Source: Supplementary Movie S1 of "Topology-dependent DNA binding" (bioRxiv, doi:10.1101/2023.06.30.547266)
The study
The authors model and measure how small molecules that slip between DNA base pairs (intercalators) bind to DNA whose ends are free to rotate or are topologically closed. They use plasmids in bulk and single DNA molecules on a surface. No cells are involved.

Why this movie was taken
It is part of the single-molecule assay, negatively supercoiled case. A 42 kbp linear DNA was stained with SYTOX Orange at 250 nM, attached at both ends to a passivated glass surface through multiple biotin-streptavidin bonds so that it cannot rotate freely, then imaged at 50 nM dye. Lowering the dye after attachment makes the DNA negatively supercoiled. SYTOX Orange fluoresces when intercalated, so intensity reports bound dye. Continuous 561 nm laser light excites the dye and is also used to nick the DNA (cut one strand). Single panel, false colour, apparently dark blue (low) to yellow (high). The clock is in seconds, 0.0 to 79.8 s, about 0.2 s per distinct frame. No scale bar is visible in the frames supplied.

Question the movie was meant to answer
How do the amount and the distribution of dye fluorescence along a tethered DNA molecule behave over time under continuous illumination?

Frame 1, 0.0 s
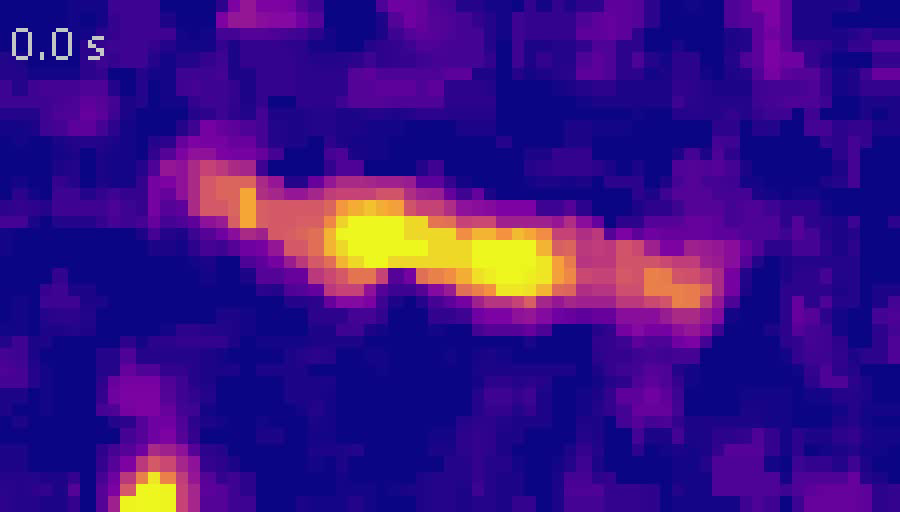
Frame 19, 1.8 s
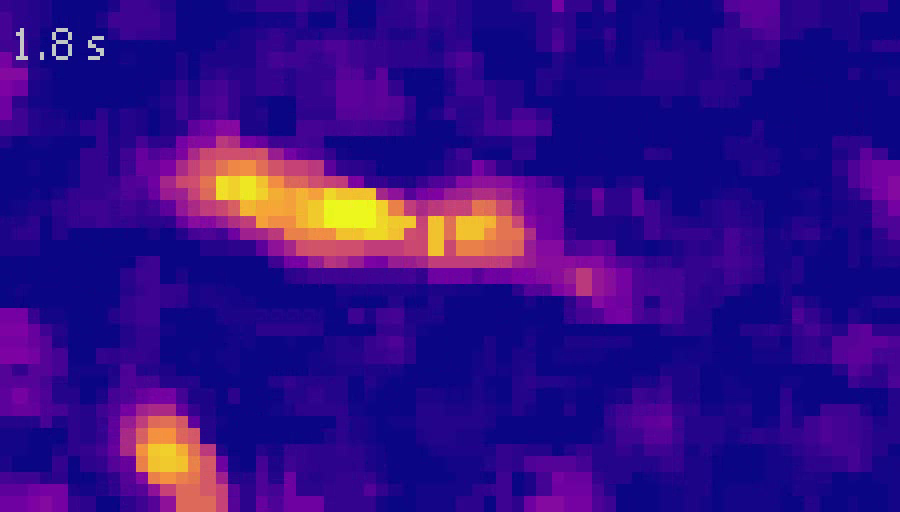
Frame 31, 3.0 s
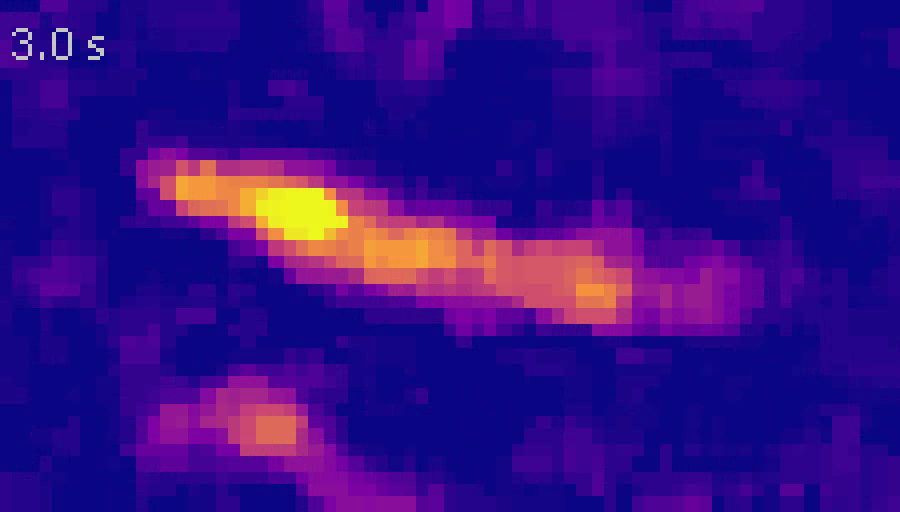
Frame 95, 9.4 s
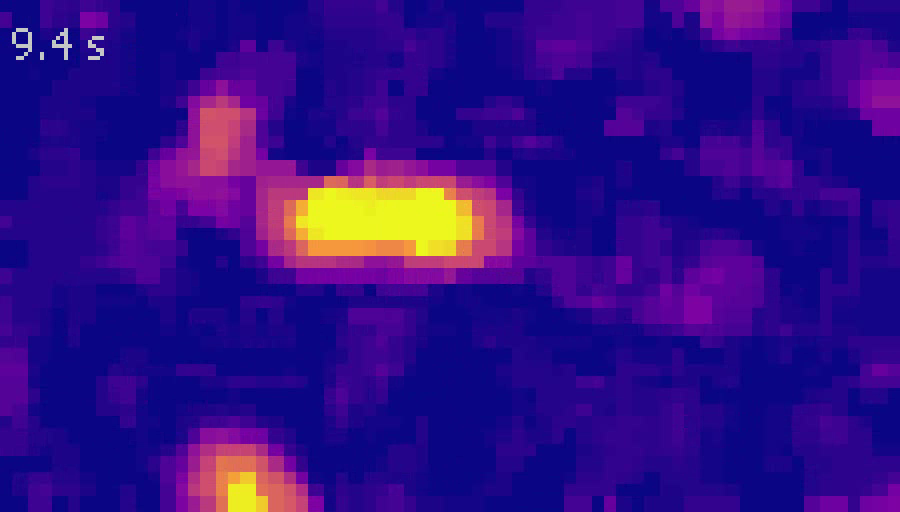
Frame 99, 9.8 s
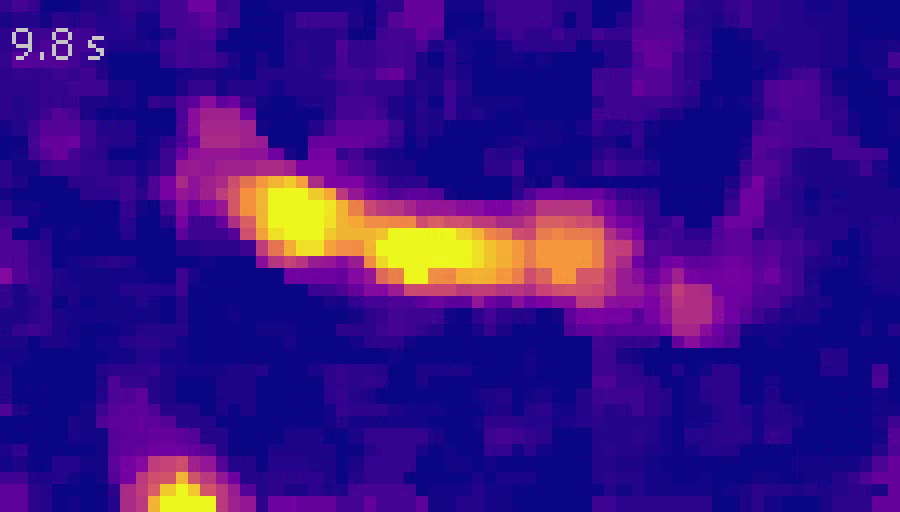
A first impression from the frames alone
Density keeps returning to two similar zones, even after the putative nick. When two foci are well separated, the second is repeatedly slightly past the middle (2.2, 4.4, 13.6, 21.8, 25.0, 27.2, 36.4, 38.8 s), while the first varies more within the near third. After the drop, weaker patches appear in similar zones at 63.8, 72.8 and 79.8 s. Work on other DNAs shows that sequence curvature can pin plectoneme tips, which could explain the early preference. Persistence after relaxation instead suggests a position-dependent cause not needing supercoils, such as surface contact, sequence-dependent dye binding, or a slow bending mode of slack DNA. Residual supercoils are also possible.

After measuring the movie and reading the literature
Bright DNA zones are not clearly permanent
In the one tethered DNA molecule of this movie, bright spots and later dim patches both favour two broad regions, but the far region lies further along after the presumed strand break, so one lasting pair of zones is not shown, although the control movie weakly hints at one.

The decisive test, fixed base-pair position in many oriented molecules, cannot be run: there is one molecule per movie. The strongest counter-evidence is in S2, where the far lobe stays at about 0.66 through its nick.

Underwound DNA stores excess turns as plectonemes, side coils that appear as bright spots. The first reader saw these spots, and weaker patches after the presumed nick, return to two zones, and suspected a cause that outlives supercoiling.

The cited images are described well: seven of eight early frames have a second focus at 0.52-0.57 of the span, and all three late ones at 0.50-0.56. They are not typical of the late period. Among frames with two separated foci, the second lies at 0.50-0.60 in 59 of 131 before the drop but only 22 of 126 after; it lies beyond 0.60 in 49 and 95. The mean far lobe is at 0.49 before and 0.63 after. The near zone is broadly similar. The shift, 0.07, is not a clean step: the early halves already differ somewhat, and against the second half it is 0.05 (0.01-0.09).

Before the drop, spots wander, merge and split, and the dip between the mean lobes is within sampling error. Two diffusing, mutually excluding objects can make such lobes without pinning, although my limits for them came from the data and the real foci are broader. After the drop, patches decorrelate rapidly on a chain that swings more widely, yet the mean dip at 0.43 is significant and agrees between halves. A homogeneous chain does not give it. Surface contact, bent geometry and optics remain untested.

In S2, both lobes are significant before nicking but only the far one after, by about 6%. The late S1 and S2 profiles resemble each other (r = 0.70), with two orientations tried and no correction. A weak sequence, binding or shared optical pattern is therefore open; I keep 20% for a common cause and 60% for two separate ones.

Figure 6A-C shows this very molecule. Frame matching puts the nick near 8.2 s of figure time, so the movie clock is five times too slow. The paper reports spots that diffuse and vanish on nicking, without average positions; a second molecule in Figure 5 also looks uneven after nicking.

Uneven plectoneme density is known and linked to sequence, with nicked DNA featureless on average. What is left is a modest uneven mean in one nicked tether, weakly echoed in another. It is a small lead for oriented molecules, not evidence of permanent zones.

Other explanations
1. One position-dependent cause acting before and after, by sequence, dye binding or geometry (about 20%). For: S2 lobes stay at 0.33-0.35 and 0.65-0.66; S1-after/S2-after r = 0.70, exceeded by 3.3% of shifts and flips of the profile, though two orientations were tried and nothing was corrected; the S1 near zone is similar. Against: S1 far focus shifts; S2 after-profile varies by only about 6%; PMC6301789 reports no SYTOX Orange sequence preference on relaxed DNA and a uniform nicked average.
2. Sequence-pinned plectonemes before the nick only (about 20% that this contributes). For: established on other templates (PMC6301789); S2 lobes before its nick are significant (509, CI 232-771; 254, CI 87-390). Against: S1 dip not significant; S2 focus positions (0.25, 0.71) equal those of random pairs (0.25, 0.70).
3. Surface contact as cause of the late S1 dip (about 35%). For: sideways SD has a shallow minimum at 0.20 (3.6, CI 3.1-4.0) against 5.0 at 0.30 (4.5-5.5). Against: its interval nearly touches or overlaps that at 0.10 (3.9-4.8); no immobile point; neighbouring points still move together (r 0.67-0.92).
4. Optics or clipped display as cause of the late dip (about 30%). For: floor in display; similar late profiles in both movies could share optics. Against: dip persists without a threshold in analysis and correlates weakly with sideways motion (-0.20). Raw data are needed.
5. Residual supercoils after the drop (under 5%). Against: long tracks vanish and the signal drops as the paper reports for nicking.
Shares for the late dip (3, 4) overlap the best explanation.

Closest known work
PMC6301789 (opened, passages), nearest: same type of assay and dye. Plectoneme density is uneven and sequence-pinned over 24-120 molecules of known orientation, while nicked DNA is featureless on average. Same: uneven average with supercoils. Left as new: an uneven mean in one nicked molecule (S1), and weakly in one more (S2), cause unknown.
PMC10783501 (opened, passages): published version of the source; spots diffuse and disappear on nicking; no position analysis in passages read.
PMC10899792 (opened, passages): largely homogeneous plectoneme distribution on bare DNA in 88 molecules, lower near attachment handles.
PMC11602141 (opened, passages): moving plectonemes on a 38 kb construct.
PMC5224516 (abstract only): predicted pinning at AT-rich tip bubbles.

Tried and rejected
Tests against the reading, all reported: drift before the drop (0.039, CI -0.002 to 0.079), the smaller shift against its second half (0.050), S2 far-lobe persistence, S1-S2 resemblance. 
Strip width and threshold: five settings, dip stays. Sideways motion: weak link, -0.20. Neighbouring molecule: outside the main strip. Repeated frames: none among decoded odd frames (smallest difference 11.2); even frames not decoded. 
Homogeneous Gaussian chain (143 Kuhn segments, 6 µm span): crude; no excluded volume, optics or noise; 3.9 peaks per frame, more than the data. 
Two-diffuser model: limits taken from the data, so it shows only that lobes can arise without pinning. 
Positive control: the code finds the visible foci in the cited frames and the S2 lobes before nicking. A check returned nothing and was rerun as a check.
Not run: molecules of known orientation, raw unclipped images, illumination map (none available).

